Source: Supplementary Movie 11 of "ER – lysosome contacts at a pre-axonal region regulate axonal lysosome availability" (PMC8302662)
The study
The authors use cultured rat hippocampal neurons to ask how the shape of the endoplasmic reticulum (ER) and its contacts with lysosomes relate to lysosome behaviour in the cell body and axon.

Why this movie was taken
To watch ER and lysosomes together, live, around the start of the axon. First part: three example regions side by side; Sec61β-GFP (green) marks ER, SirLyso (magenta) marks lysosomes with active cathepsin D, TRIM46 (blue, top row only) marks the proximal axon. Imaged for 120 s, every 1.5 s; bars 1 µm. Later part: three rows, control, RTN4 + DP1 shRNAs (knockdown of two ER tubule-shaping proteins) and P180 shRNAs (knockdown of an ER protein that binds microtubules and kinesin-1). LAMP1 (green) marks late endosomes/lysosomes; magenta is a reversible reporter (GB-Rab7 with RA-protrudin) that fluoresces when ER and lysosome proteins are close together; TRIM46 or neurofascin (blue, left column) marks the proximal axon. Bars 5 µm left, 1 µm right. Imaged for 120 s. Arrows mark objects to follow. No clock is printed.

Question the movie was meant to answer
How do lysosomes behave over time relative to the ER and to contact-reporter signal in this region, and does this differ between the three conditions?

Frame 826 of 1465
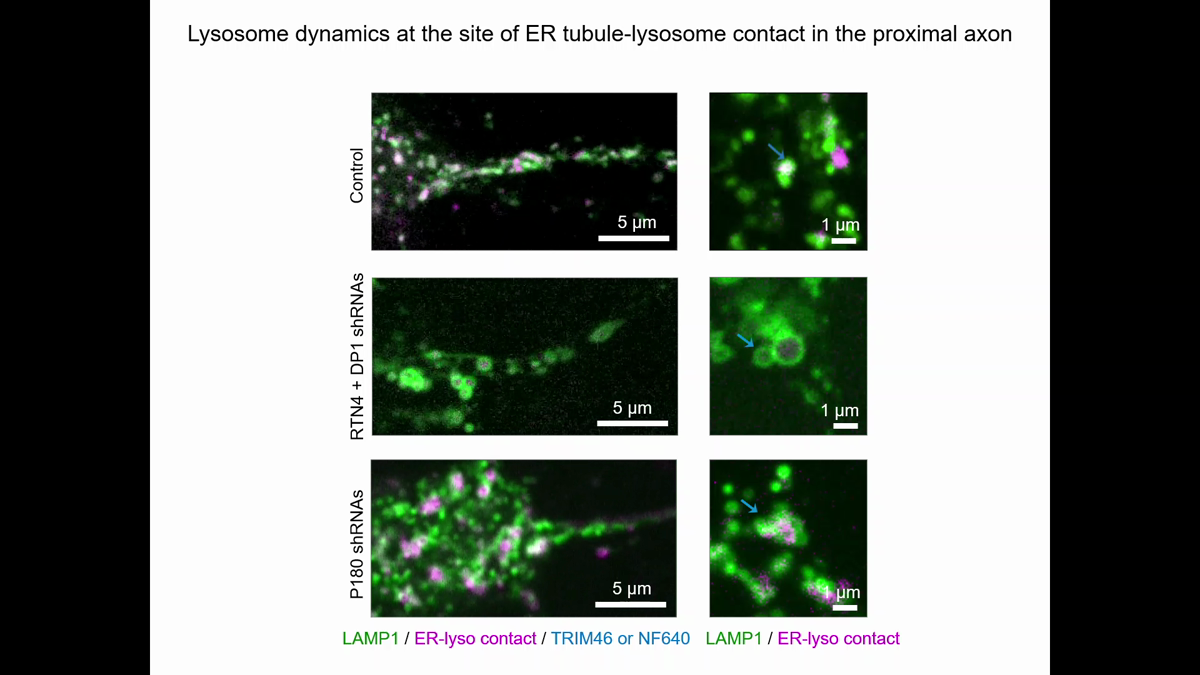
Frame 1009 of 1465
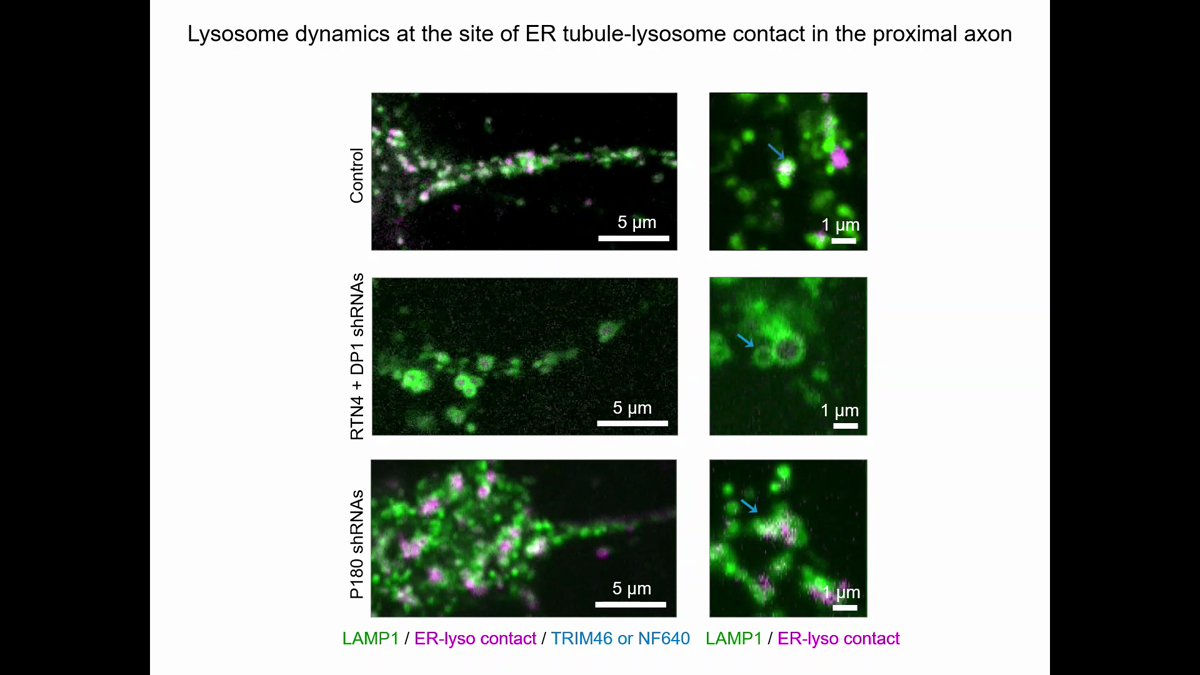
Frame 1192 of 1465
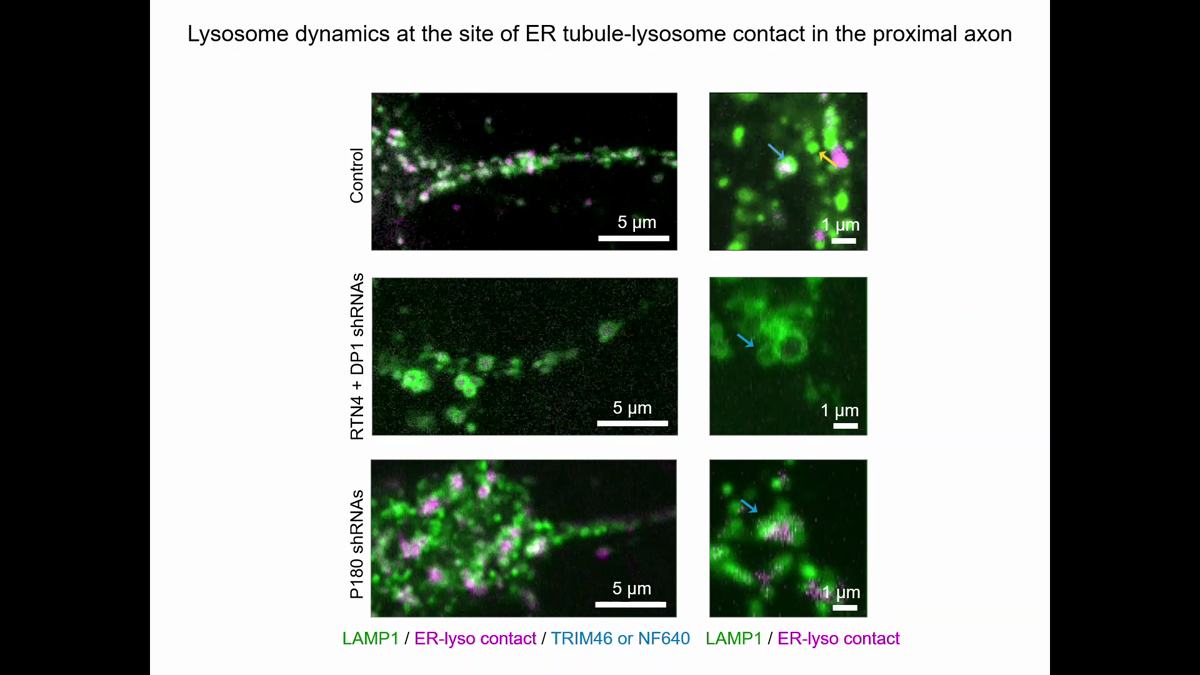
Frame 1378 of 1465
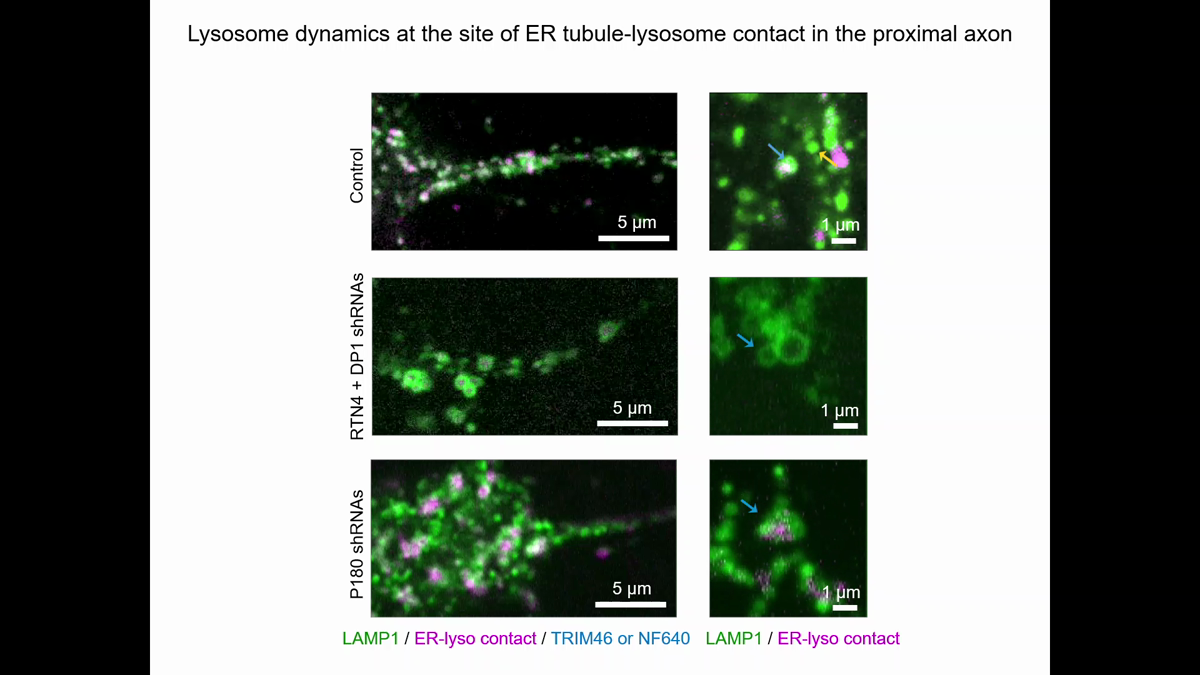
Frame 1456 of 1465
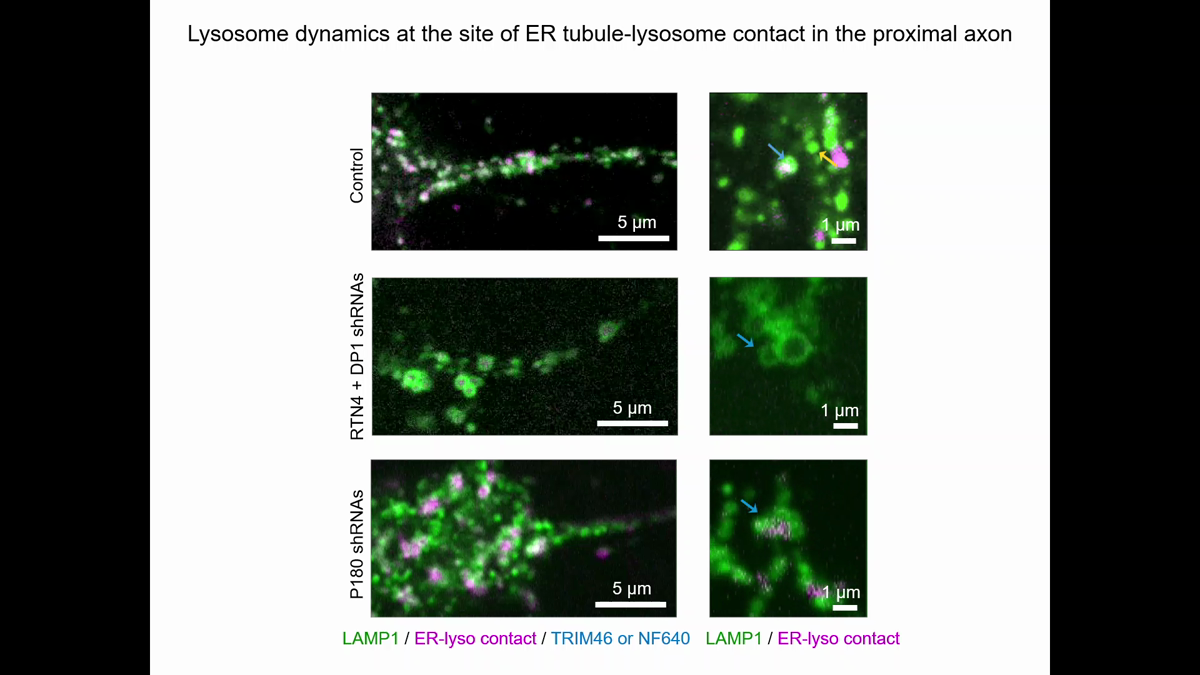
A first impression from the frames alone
ER-contact signal stays with the parent while contact-poor LAMP1 membrane leaves. The frames show a contact-rich body with a LAMP1-positive, contact-poor lobe. The lobe elongates and ends as a separate small body about 1.4 µm away, with reporter signal still on the parent. The contact-poor side exists before separation, so membrane may be sorted before any cut. In other cells ER contacts can mark endosome fission sites. Inference: the ER (or Rab7) domain anchors one pole while a motor pulls the Rab7/protrudin-poor pole, which would make the two products molecularly different. A docked, contact-poor lysosome leaving would look similar.

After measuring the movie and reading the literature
Contact signal stays with one dividing lysosome
In the one event available, a LAMP1-labelled piece pulled away from a lysosome within seconds without carrying measurable ER-contact signal, but many other moving lysosomes in the control axon view do carry that signal, so this is not a general rule.

The tests that would decide the mechanism could not be run: no ER, motor, total Rab7 or lumen channel exists in this view, and there is one event. The test of generality that could be run came out against it. In the wide control view, 21 of 25 moving LAMP1 transients carried reporter above the floor of the 349 bodies sampled, 11 of them at more than twice the floor. That view has no calibrated bleed-through, but it gives no support to the idea that mobile lysosomes are contact-poor.

What is seen, in 1 of 1 separations in one control cell, is clear. A lysosome with a compact reporter patch sends out a LAMP1 extension from frame 1096. It becomes a bridge at 1129-1141, thins at 1150 and ends as a separate body 1.48 µm away. The product's blue/green ratio is 0.09-0.16, at or below that of other bodies, while the patch keeps 1.0-1.5. Both channels update, so this is not a frozen overlay.

The first reader's account needs one correction. The lobe at 1009 lies below the patch and has vanished by 1072; the extension comes from the upper right. That side was, however, already reporter-poor at 1072-1090, so the weaker statement holds: the bud grew from membrane without measurable reporter.

Fission is the likelier reading, because a round stage is followed by a thinning bridge. A docked neighbour leaving is still possible at this resolution and saturation. Sorting and anchoring are untested and not needed: about a third of the parent rim was reporter-free, so chance placement of a bud would often give the same picture. Nor is the parent specially still: three other patches in the panel move as little, and overexpressed reporter halves could hold such patches.

Movie 8, with a cathepsin dye instead, gives one clearly dye-free product in three control fission panels, so unequal products are already part of the paper's own categories.

The source paper prints this event in Fig. 7d and sketches signal-free release in Fig. 7b; its Discussion suggests contacts stabilise the parent while kinesin-1 pulls the bud. Figs 4 and 5 and the movie descriptions add no count of reporter inheritance, and the supplementary information has no match for the reporter. The nearest outside paper opened, on COS-7 late endosomes, shows fission factors at ER-associated buds staying on the vacuole side. What remains new is small: one unquantified detail of a published event, worth scoring over many fissions.

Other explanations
1. Docked reporter-poor neighbour leaving, no fission (about 25-30%). For: most close-view bodies are reporter-poor, a separate-looking lobe is present at 1009-1066, resolution is diffraction-limited and green is saturated. Against: round stage and a thinning bridge.
2. Chance geometry within true fission (about 50% that nothing more is needed): about a third of the rim is already reporter-free.
3. Overexpressed GB-Rab7 and RA-protrudin holding a stable patch that need not mark an anchor (can coexist with 2). For: the other three patches are equally still and a very bright one has little LAMP1.
4. Channel delay or frozen channel (under 5%): channels exposed 100-200 ms one after another, magenta updates.
5. Weak reporter on the product below the bleed-through limit: not excluded.

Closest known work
PMC8302662 (source, opened): same event in Fig. 7d and a parent-stabilising, kinesin-pulled model in the Discussion. Left over: the unstated, unquantified lack of reporter on this one product.
PMC9274145 (nearest outside paper, opened in passages): COS-7 late endosome buds, fission at ER contacts; actin, ARP2/3 and COR1C stay on the vacuole side, FAM21 leaves with the bud. Same kind of unequal partition; different markers and cell, and there ER is recruited to the bud.
PMC10243584 (review, opened in passages): ER contacts in endosome fission; protrudin hands kinesin to Rab7/FYCO1 late endosomes. No reporter partition.
PMC5412567 (not opened, abstract opening only): spastin-IST1 at ER contacts drives tubule fission.
PMC4634643 and PMC3608491: tried, unavailable, so untested.

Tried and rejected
Mobile bodies in general lack reporter: came out against (21 of 25 above floor; also 27, 34). Parent patch unusually anchored: not supported, all four patches equally still. The 1009 lobe as the product: not supported, although the budding side was reporter-poor at 1072-1090. LAMP1 mass balance: unusable, saturated. Frozen magenta: rejected. Contact loss by the parent: no trend. A check measured the wrong box and its numbers are discarded. In a check the upper-left rim sectors are contaminated by the blue arrow and are not used for side, so the rim fractions are approximate.

